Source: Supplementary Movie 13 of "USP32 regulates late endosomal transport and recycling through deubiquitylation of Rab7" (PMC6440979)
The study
The authors deplete USP32 with siRNA in cultured human cells and test what this enzyme, which removes ubiquitin from other proteins, does in the endosomal system. One focus is the small GTPase Rab7, found on the membrane of late endosomes.

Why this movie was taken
It is the control for a comparison with USP32-depleted cells and with cells carrying a Rab7 mutant. Live human melanoma MelJuSo cells, treated with a control siRNA (siCtrl), stably express GFP-Rab7 (green, marks Rab7-positive late endosomes). Lysotracker DeepRed (magenta) labels acidified compartments; where both signals are strong the overlay looks white. This is a single-panel confocal time-lapse, a selected zoom cut from a larger field, with one frame every 5 s and 50 frames in the file. No clock is printed. Scale bar 10 µm (white bar, lower right in the first frame). Cell and nuclear outlines are not drawn.

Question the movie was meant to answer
How do the shape and membrane of individual GFP-Rab7-positive endosomes change over time in control cells, if at all?

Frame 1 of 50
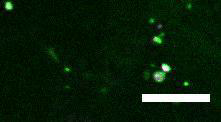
The late endosomes of this melanoma cell receive cargo from the cell surface and either pass it on to lysosomes for degradation or return part of it in membrane carriers. Rab7 helps direct that choice: when GTP-bound it sits on the endosomal membrane and, from other work, recruits effectors for motor transport, for tethering and fusion, and for retromer-dependent recycling through tubules. Proton pumps acidify the lumen, where Lysotracker accumulates. USP32 removes ubiquitin from proteins and is intact here, so these cells set the normal behaviour against which its loss and the Rab7 mutant will be judged, in particular whether individual endosomes keep their shape or send out membrane.

At the start, the endosomes are a mixed population. Two touching or closely apposed compartments, one round and nearly 2 µm across, the other smaller and brighter, carry both GFP-Rab7 and Lysotracker, so they are acidified late endosomes or endolysosomes. On the round one, Rab7 is patchy around the Lysotracker-positive interior. Smaller Rab7 spots nearby show little Lysotracker, and are probably less acidic or simply too small to detect. One faint, elongated Rab7 structure stands apart from these and could be a tubule or an endosome blurred by movement; a single frame cannot tell.

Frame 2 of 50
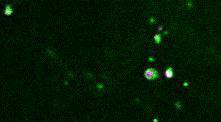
The two large acidified endosomes are being moved separately: they draw about 1 µm further apart within 5 s, so their contact in the first frame was a close approach or a brief tether, not a completed fusion. The round one shifts by more than 1 µm, and other work would attribute a step that large to dynein or kinesin on microtubules, though tracks are not visible here. Nearby small Rab7 spots behave differently, one staying put beside them, so movement is set endosome by endosome rather than by drift of the whole cell.

The round endosome also becomes lopsided. Lysotracker stands out on its leading side, while a Rab7-rich, Lysotracker-poor bulge lies on the side facing its former neighbour. This may be a membrane domain pulled out or a small attached endosome, but movement between recording the two channels could mimic it. The faint elongated Rab7 structure weakens yet holds its place, which makes motion blur less likely.

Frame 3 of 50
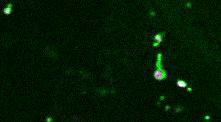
A Rab7-positive tubule about 2.5 µm long now stands out from the round endosome, where none was visible 5 s earlier. It carries little or no Lysotracker, which stays in the rounded body; a narrow lumen may simply hold too little dye to detect. Pulling of at least 0.5 µm/s would suit a motor drawing membrane along a microtubule, and tubules like this can feed recycling or fusion. Whether the endosome itself sent it out is less sure: the tubule holds nearly as much Rab7 as the whole round body, yet that body keeps its own Rab7. The membrane may have come from a part of the endosome outside the focal plane, or be another endosome stretched out as it docked. The separate Rab7 spot beside the endosome is gone from its place, but held only about a fifth of the tubule's Rab7, so at most it contributed.

The endosome has also moved back about 1.5 µm, yet its Rab7-rich bulge stays on the same side, now leading. That favours a real membrane domain or attached endosome over channel delay. The brighter acidified endosome travels separately, about 2.5 µm, ending beside a small Rab7 spot without evident fusion.

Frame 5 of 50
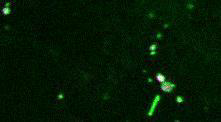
The Rab7-rich membrane parts from the round endosome by fission or undocking. Within 5 s of the tubule's appearance, the acidified body is nearly symmetrical, having lost both tubule and bulge, while a compact, strongly Rab7-positive, mostly Lysotracker-poor body lies about 3 µm away. Five seconds later that body has left its place, and a free, straight Rab7 tubule nearly 3 µm long lies on the endosome's other side. Tubule, compact body and new tubule carry similar amounts of Rab7, so the same membrane was probably gathered up and pulled out again, by motors along a microtubule, though a different carrier entering focus is possible.

The acidified body keeps its size and its Rab7 throughout, which fits release of a briefly docked, separate endosome better than loss of its own visible membrane; fission of membrane outside the focal plane remains possible. It also keeps clear Lysotracker, so it survives the parting, and now bears a new short Rab7 protrusion. The brighter acidified endosome has returned against it, but both remain distinct, showing contact rather than completed fusion.

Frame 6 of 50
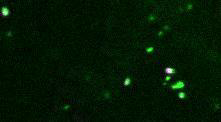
The Rab7 membrane is probably being remodelled again. Within 5 s the free straight tubule is gone, and a Rab7-rich, Lysotracker-poor body with a short tail, about 2 µm long, appears close to where the round acidified endosome was. The likeliest reading is that the tubule gathered into a vacuole-like head as it was carried about 4.5 µm, a pace motors can sustain. Fusion with the round endosome is poorly supported: the merged body should hold Lysotracker and about twice the Rab7, whereas this one lacks clear Lysotracker and carries roughly the Rab7 of the tubule alone.

The round acidified endosome itself can no longer be identified, and probably left the focal plane. Its brighter acidified neighbour moves off by nearly 2 µm still strongly Lysotracker-positive, which confirms their contact was transient. A small Rab7 spot now sits just beside it. Another Rab7- and Lysotracker-positive endosome appears several micrometres away, by fast transport or from another focal plane.

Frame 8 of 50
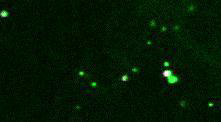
The Rab7-rich membrane rounds up and then docks on the brighter acidified endosome. Within 5 s its tail is drawn in and it becomes a sphere about 1.4 µm across, as expected when pulling stops and membrane tension takes over; this supports the vacuole-like reading. Five seconds later both partners have each moved about 1 µm to meet, and the Rab7 body is lobed again. Lysotracker stays on the acidified side of a sharp boundary, so their contents have not visibly mixed: this is close apposition, perhaps tethering, rather than full fusion. Two small Rab7 spots that lay between them are no longer there, and one spot now sits on the acidified endosome's far side. They may have moved or been absorbed.

Elsewhere, an acidified endosome apparently shuttles about 3 µm out and back, probably by opposing motors. An elongated Rab7 structure becomes compact as another spot appears along its axis, consistent with fission or a passing neighbour.

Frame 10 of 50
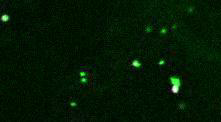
The Rab7-rich body and the acidified endosome repeatedly bind and release without visibly merging. Within 5 s the acidified endosome breaks away and appears about 4 µm off, past its partner, consistent with a motor-driven run; 5 s later it has returned and touches the Rab7 body's other side. The last docking was therefore brief and reversible, and their distinct contents still argue against full fusion. The Rab7 body is round while free and angular on contact, twice over, so probably tethers or motors pull its flexible membrane out of shape. A faint Lysotracker-positive, Rab7-poor speck briefly marks the departure site, perhaps a fragment left behind or another small compartment.

Nearby, a Lysotracker-positive endosome and a Rab7 spot are replaced by one compact body, which then moves about 1 µm as a unit. Its more acidic and Rab7-rich sides remain distinguishable, so stable docking or early fusion both fit. Two other Rab7 spots converge and touch, but stay separate.

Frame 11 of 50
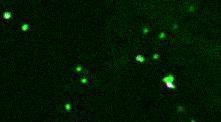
The Rab7-rich body and the acidified endosome now travel as a pair: both shift about 1 µm the same way within 5 s and stay joined, so this contact outlasts the previous ones and is probably tethered. Both also change shape. The Rab7 body becomes three-cornered, and the acidified endosome, rounded 5 s earlier, is drawn into a taper pointing away from its partner. Opposing pulls by motors and the tether would stretch flexible membranes this way, though movement between channels may exaggerate the taper. Lysotracker still stops at the boundary, so full fusion remains unsupported.

The compact body nearby moves another 1 µm and shows two lobes, both with Rab7 and Lysotracker. This fits two docked endosomes or an unfinished fusion, and a small Rab7 spot closes in without touching it. The two Rab7 spots that had met separate to nearly 2 µm, so their contact was transient. A bright Rab7 endosome also appears far from these; its undiminished neighbour makes arrival likelier than fission.

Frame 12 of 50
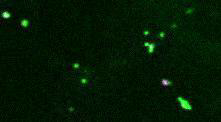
The Rab7-rich body and the acidified endosome separate again, so the probable tether I inferred was released after at most about 15 s. The Rab7 body appears about 4 µm away, past its partner, a distance motors can cover in 5 s, and is now a spindle over 2 µm long. It is drawn out away from its old partner, so that contact is not needed to deform it; motors pulling on different sites could do this. It has, however, arrived beside or over the site of a faint Rab7- and Lysotracker-bearing endosome, and a pale patch within the spindle may be that endosome, so a new contact could also shape it. The acidified endosome shifts by less than 1 µm and recovers a compact, Lysotracker-rich body. Their distinct signals after parting further weaken full fusion, though a small exchange could go undetected. A small Rab7-bearing, Lysotracker-poor tail on the acidified endosome may be its own protrusion or membrane left by the partner.

The two-lobed body nearby moves about 2 µm and becomes branched, with a small Rab7 bead joined by a narrow bridge. The adjacent spot has vanished from its place, so docking is likely, but an emerging bud would look similar.

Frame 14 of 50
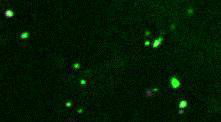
The Rab7-rich body is pulled into a tubule again and recoils: within 5 s a thin, Lysotracker-poor tubule nearly 3 µm long runs past a rounded bulge, and 5 s later it is gone. Such alignment suggests motors drawing membrane along a microtubule. Two compact bodies remain in this area: one strongly Rab7-positive and Lysotracker-poor, about 4 µm away, and one near the tubule site with Rab7, some Lysotracker and a dim tail. The second is probably the mixed-marker endosome over which the tubule lay, seen then as the bulge with its paler core. Together the two bodies hold as much Rab7 as tubule and bulge did, so the tubule most likely gathered into the first body, which moved away whole and left the other behind.

The acidified endosome was larger and rich in both markers at the intermediate step, but can no longer be identified with confidence. The endosome at the tubule site has far too little Lysotracker to be it; a faint Lysotracker-positive spot about 2.5 µm from its last position could be the same endosome moving out of focus.

Nearby, the branched body and its Rab7 bead part, consistent with undocking or bud fission. The body lengthens toward a Rab7 spot that disappears, probably by docking.

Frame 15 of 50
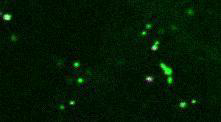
The Rab7-rich body redistributes its membrane again, this time on two sides. Within 5 s its compact form gives way to a chain about 3 µm long: a stubby protrusion, a rounded but smaller middle, and a Rab7 bead at the opposite end, joined by a narrow neck or just touching. The shrinking of the middle suggests that its own membrane fed both extensions, probably through opposing motor pulls, with the bead perhaps nearing fission. A docked neighbour remains possible, although no equally bright Rab7 spot lay close by before. A pale patch on the middle hints at some Lysotracker there.

A dim Lysotracker compartment about 3 µm away is replaced by a brighter one nearby, more likely by movement into focus than by rapid acidification. The compact endosome left near the earlier tubule site stays put, while its dim tail disappears and a separate spot appears on another side, so that tail may have been a neighbour.

The formerly branched body resolves into a Lysotracker-rich end and a narrow Rab7 lobe, so tubulation or docking both fit.

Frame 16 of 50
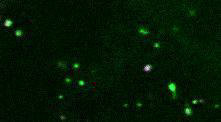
The Rab7-rich body draws in its two-sided extension, which lasted no more than about 10 s. Within 5 s the stubby protrusion is gone, and a compact head with a thin, dim tail sits about 2 µm away, just past the bead's former position. Probably the pull on the protrusion's side was released, letting its membrane recoil while motors carried the body toward the bead's end. Not all the membrane is accounted for, however: head and tail together carry only about half the Rab7 of the chain. No equally bright free bead lies nearby, so part of the body, perhaps with the bead, has probably tilted out of the focal plane; loss of the bead by fission is possible. The tail still points the way the bead did, and most of it shows little Lysotracker.

The Lysotracker-rich compartment moves about 1.5 µm independently and looks rounder, without contact.

The formerly branched body also becomes compact, so its narrow Rab7 lobe retracted or detached. Beyond it, two separate Rab7 spots are replaced by one elongated structure, consistent with docking or early fusion.

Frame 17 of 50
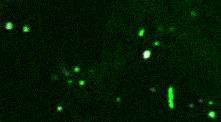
The Rab7-rich body is stretched into a tubule again, now apparently along its whole length. Within 5 s its head and thin tail become one straight, almost evenly wide rod about 3 µm long, mostly Lysotracker-poor. One end stays where the head was, while the other advances more than 1 µm beyond the former tail tip. The tail was therefore probably already under tension, with motors pulling membrane along a microtubule while the head was held in place. The rod carries about as much Rab7 as the chain did 10 s earlier and nearly twice that of the head and tail, so the missing membrane has probably come back into the focal plane and no part was lost. The return of this shape after each collapse suggests reversible stretching, with no fission visible here.

The Lysotracker-rich compartment moves another 2 µm and so extends a directed run: in 15 s it has covered nearly 6 µm along an almost straight line at about 0.4 µm/s, as processive motor transport would. Its Rab7 and Lysotracker rise together, which fits an endosome returning to focus rather than Rab7 recruitment. It now holds as much Lysotracker as the acidified endosome lost from view 15 s ago, and is probably the same one. The elongated Rab7 structure beyond it turns and becomes more compact but stays single, compatible with lasting docking or fusion.

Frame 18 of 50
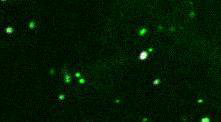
The Rab7 rod leaves the imaged plane or breaks up within 5 s, so full-length stretching lasts less than about 10 s. A compact endosome about 2 µm from its former site carries Rab7 and clear Lysotracker. It holds only about a fifth of the rod's Rab7 and is more likely the dim Lysotracker compartment seen nearby before, brought into focus or joined by some of that membrane. The larger Rab7-rich body at the edge of the view is not the recoiled rod either: it was already there beside the rod, with about a third of its Rab7, and has gained none. No visible endosome takes up the rod's membrane, so departure from the focal plane is likelier than fusion, though fission into pieces that also left cannot be excluded.

Elsewhere, a small Rab7 spot moves about 1 µm up to the brightest acidified endosome and touches it. Both stay distinct, so this is docking or close approach, not visible fusion. In the distant cluster, two Rab7 spots also draw closer while remaining separate, the same approach-and-contact behaviour seen earlier.

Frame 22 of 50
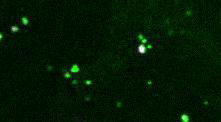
The endosomes enter a phase of prolonged contacts. The brightest acidified endosome keeps its small Rab7 partner for about 15 s: the spot becomes a Rab7-rich, Lysotracker-poor lobe on its surface, shifts along its side, then emerges again as a narrowly separated spot. Its re-emergence favours docking, perhaps through Rab7-recruited tethers, over full fusion, though brief kiss-and-run exchange would be invisible. A second Rab7 endosome nearby stretches into two lobes, compacts, then approaches to form a beaded chain against the acidified endosome. It ends as two touching beads just off it, so this membrane may be dividing or was always a docked pair.

In the distant cluster, several Rab7 spots converge into one bright curved body that becomes compact and three-lobed. Lasting at least 10 s, it could be a docked group or incomplete fusion.

The large body at the edge, now fully in view, combines Rab7 with Lysotracker and stays compact, an ordinary mixed late endosome that neither tubulates nor divides here.

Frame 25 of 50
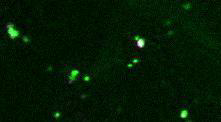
The acidified endosomes go on exchanging partners without visibly merging. Within 5 s the two-bead Rab7 membrane probably runs past the brightest acidified endosome, more than twice its own length, and settles beyond it. The beads then hold their places for 10 s, nearly touching and slightly apart in turn. Moving and stopping together suggests they are linked or share a microtubule, but shows no completed division. The acidified endosome keeps one small Rab7 partner, partly overlapping it and then distinct again, which favours docking over absorption. This may be its earlier partner or a replacement.

The three-lobed cluster loosens into an elongated body with a separate small bead, then turns and compacts, with a weakly acidic patch at one end. Its members probably rearrange while tethered, so the earlier contact was not stable fusion.

A large lobed Rab7 body, newly in view, moves against an acidified compartment that hardly shifts. Lysotracker stays at one end, suggesting fresh docking without visible content mixing.

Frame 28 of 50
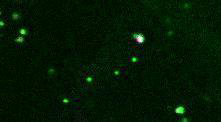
The large lobed Rab7 body disperses, showing that it was at least partly a cluster of endosomes rather than one large compartment, which corrects my earlier reading. Within 10 s it resolves, along with a mixed-marker neighbour, into about five Rab7-positive units with different Lysotracker content; 5 s later these have spread apart. Probably their tethers release while motors pull members in different directions. Their retained differences argue against full content mixing, though fission of some shared membrane remains possible.

The two Rab7 beads also part: one barely moves while the other withdraws stepwise, roughly tripling their separation. Any link has therefore broken or stretched beyond detection, but prior fission cannot be told from undocking.

The brightest acidified endosome instead keeps a Rab7-rich lobe, with Lysotracker still concentrated opposite it, so this contact persists without visible mixing. The elongated body elsewhere vanishes within 5 s while its adjacent bead stays put and little changed, making rapid departure or loss of focus likelier than absorption into that bead.

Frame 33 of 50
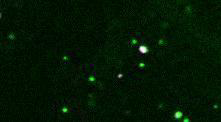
The brightest acidified endosome finally releases its long-held Rab7 partner. The Rab7-rich lobe becomes a distinct bead within about 10 s, stays close or touching, then parts visibly in the last 5 s. The bead barely moves while the acidified endosome moves away, so its link probably gave way as the endosome was pulled off. It keeps its strong Lysotracker signal, favouring undocking over fusion, though late fission of its own lobe would look similar. Another Rab7 spot, stationary for about 15 s, then jumps toward it without contact: a pause-and-run pattern typical of motor transport.

The large Rab7-positive endosome shows milder deformation. It elongates with a small lobe, then rounds within 5 s around a Lysotracker-positive interior. That lobe could be a retracting protrusion or a passing neighbour.

In the distant cluster, two bodies give way to one mixed-marker body, which dims 5 s later, so docking or fusion cannot be distinguished from loss of focus. A small mixed-marker compartment appears 10 s after a Rab7 spot was last seen nearby; arrival of another endosome is likelier than rapid acidification.

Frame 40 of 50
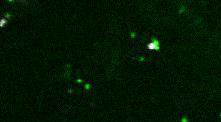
The brightest acidified endosome keeps gaining and shedding Rab7-rich membrane while its acidic content stays apart. It first elongates, with a Rab7-rich end already hinted at as a nearby bead approaches; 5 s later the bead is gone and that end is a clear lobe. Docking is likely, but the endosome's own membrane may contribute. In the next 5 s a beaded, Lysotracker-poor tail about 1 µm long projects from another side, and 5 s after that the endosome is compact with a dim Rab7 bead just off it where the tail pointed. Release of the tail's tip, by fission or undocking, is therefore likelier than full absorption, though some membrane may have been retained.

A Rab7 crescent then becomes a distinct side lobe, and in the last 5 s a larger two-lobed Rab7 body replaces it as a bright Rab7 endosome nearby leaves its place. Motor-driven arrival and tethering would explain this. Lysotracker still stops at the boundary, so visible mixing is absent. The partner released earlier stays close without reattaching, supporting true separation.

Elsewhere, a single Rab7 endosome gives way to a three-part cluster that lasts under 15 s, again favouring transient contact or remodelling.

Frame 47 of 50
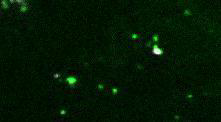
The brightest acidified endosome sheds most of its newly acquired Rab7-rich membrane, while its acidic content again stays behind. The two-lobed Rab7 body first shifts to the endosome's other side and compacts, and within 15 s of the start a separate Rab7 body sits just off it. At that moment a thin, beaded, Lysotracker-poor protrusion, just over 1 µm and about as long as the endosome is wide, also extends from another side. Within 5 s it has become a short lobe with a free spot beyond it, still separate 5 s later and then no longer there. Probably a motor drew out membrane whose tip then broke off, but docked beads coming loose would look the same. One small Rab7 lobe remains at the end. The separated body stays close, at times touching again, which supports reversible docking, although fission of shared membrane is possible.

Elsewhere, a Rab7-rich endosome elongates, then rounds within 5 s, as released tension would allow, and brightens over the next 5 s; late-arriving membrane or better focus could add brightness. Small Lysotracker-positive compartments come close without visibly merging, so its membrane remodels without evident acidification.

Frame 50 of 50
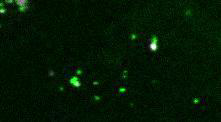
The brightest acidified endosome regains its Rab7-rich membrane without visibly mixing contents. The separate Rab7 body that had stayed just off it and the endosome's short lobe close up within 5 s into a narrow chain. After 10 s they form a compact Rab7 cap on the Lysotracker-rich body, which is drawn out again in the last 5 s. The returning membrane is therefore the earlier neighbour, which favours reversible docking for that body, or a link too thin to see. It is not the spot freed from the tip of the beaded protrusion, which does not visibly return, so the breaking off of that tip remains possible.

The Rab7-rich endosome loses its rounded form, growing a stub, becoming angular, then lobed. A mixed-marker lobe appears where a dim neighbour had just come close, suggesting docking rather than acidification of the endosome itself. A separate Rab7 bead now lies beside it, either released from it or the bright spot that left its place nearby.

To the end, these control endosomes change shape within seconds. Motors and tethers probably drive this, but completed fusion or fission is never proven here.

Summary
Late endosomes and lysosomes exchange cargo and membrane through motor transport, tethering, fusion and fission, which other work shows Rab7 helps organise. Here, acidified endosomes carrying Rab7 and Lysotracker share the cytoplasm with Rab7-rich, Lysotracker-poor membranes. At 10 s a tubule about 2.5 µm long extends from or beside a round acidified endosome, and by 15–20 s Rab7-rich membrane lies apart from it. From 35 to 55 s a Rab7-rich body and an acidified endosome repeatedly meet and part without visible mixing. Around 60–80 s Rab7 membrane forms a tubule, a beaded chain, a compact head and a rod, probably stretched by motors and rounded by membrane tension; each tubule is gone within 5 s of being seen. From 65 to 80 s an acidified endosome, probably the same one, runs nearly 6 µm in a straight line. After about 90 s contacts last longer: this endosome keeps small Rab7 partners, parts from one by 160 s, and acquires more by 195 s. Short beaded tails also extend from it at 175 and 210 s, each followed within 5 s by a free bead. Clusters also assemble and disperse. At 245 s it again bears an extended Rab7-rich lobe. Following individuals between 5 s frames is sometimes uncertain.

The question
The movie answers partly. Control endosomes are clearly dynamic: Rab7-positive membranes elongate, form tubules, lobe and round up within 5–10 s. The best evidence is frames 3–5 (tubule and separation), 12–17 (spindle, tubule, chain, compact head, rod), 36–37 and 43–44 (tail or protrusion, then a free bead) and 49–50 (cap drawn out). Frames 8–12 show reversible contacts that also alter apparent shape. The chain and the rod carry similar amounts of Rab7, which supports stretching of one membrane. Less clear is which endosome a tubule comes from: the round endosome keeps its Rab7 when the first tubule appears and leaves, and docked neighbours, focal movement and 5 s gaps can mimic budding. No fusion or fission is proven. This control alone cannot show what USP32 loss or the Rab7 mutant changes. In the companion USP32-depleted movie a Rab7 tubule, at times over 15 µm long, shortens and regrows but persists for about 5 min, whereas tubules here are about 3 µm and brief; one zoom of each is only suggestive.

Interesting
1. Rab7-rich membrane stays distinct from acidic content, even during contact (frames 8, 25, 50). It could be a recycling domain or a separate, less acidic endosome. The separation is fairly certain, its identity is not. Image retromer subunits and a loaded fluid-phase dextran together, at higher speed.

2. Contacts repeatedly form and release (frames 8–12, 22–33, 43–49), suggesting reversible tethering, perhaps with undetected kiss-and-run exchange through small pores at tethered membranes, as proposed from electron microscopy (PMC8186482). I am moderately confident of reversibility, but not of exchange. Load endosomes with two dextrans in sequence and measure transfer; deplete HOPS and time the contacts.

3. Rab7 membrane stretches and recoils within seconds, sometimes along a straight axis (frames 13–18). This could reflect competing motors on microtubules, whose pull is thought to tension endosomal membrane and aid scission (PMC4021352). The shape changes are clear; one membrane's continuity and the motor cause are tentative. Image fast volumes with labelled microtubules, then acutely inhibit dynein or kinesin-1, or depolymerise microtubules, and measure tubule frequency and lifetime.

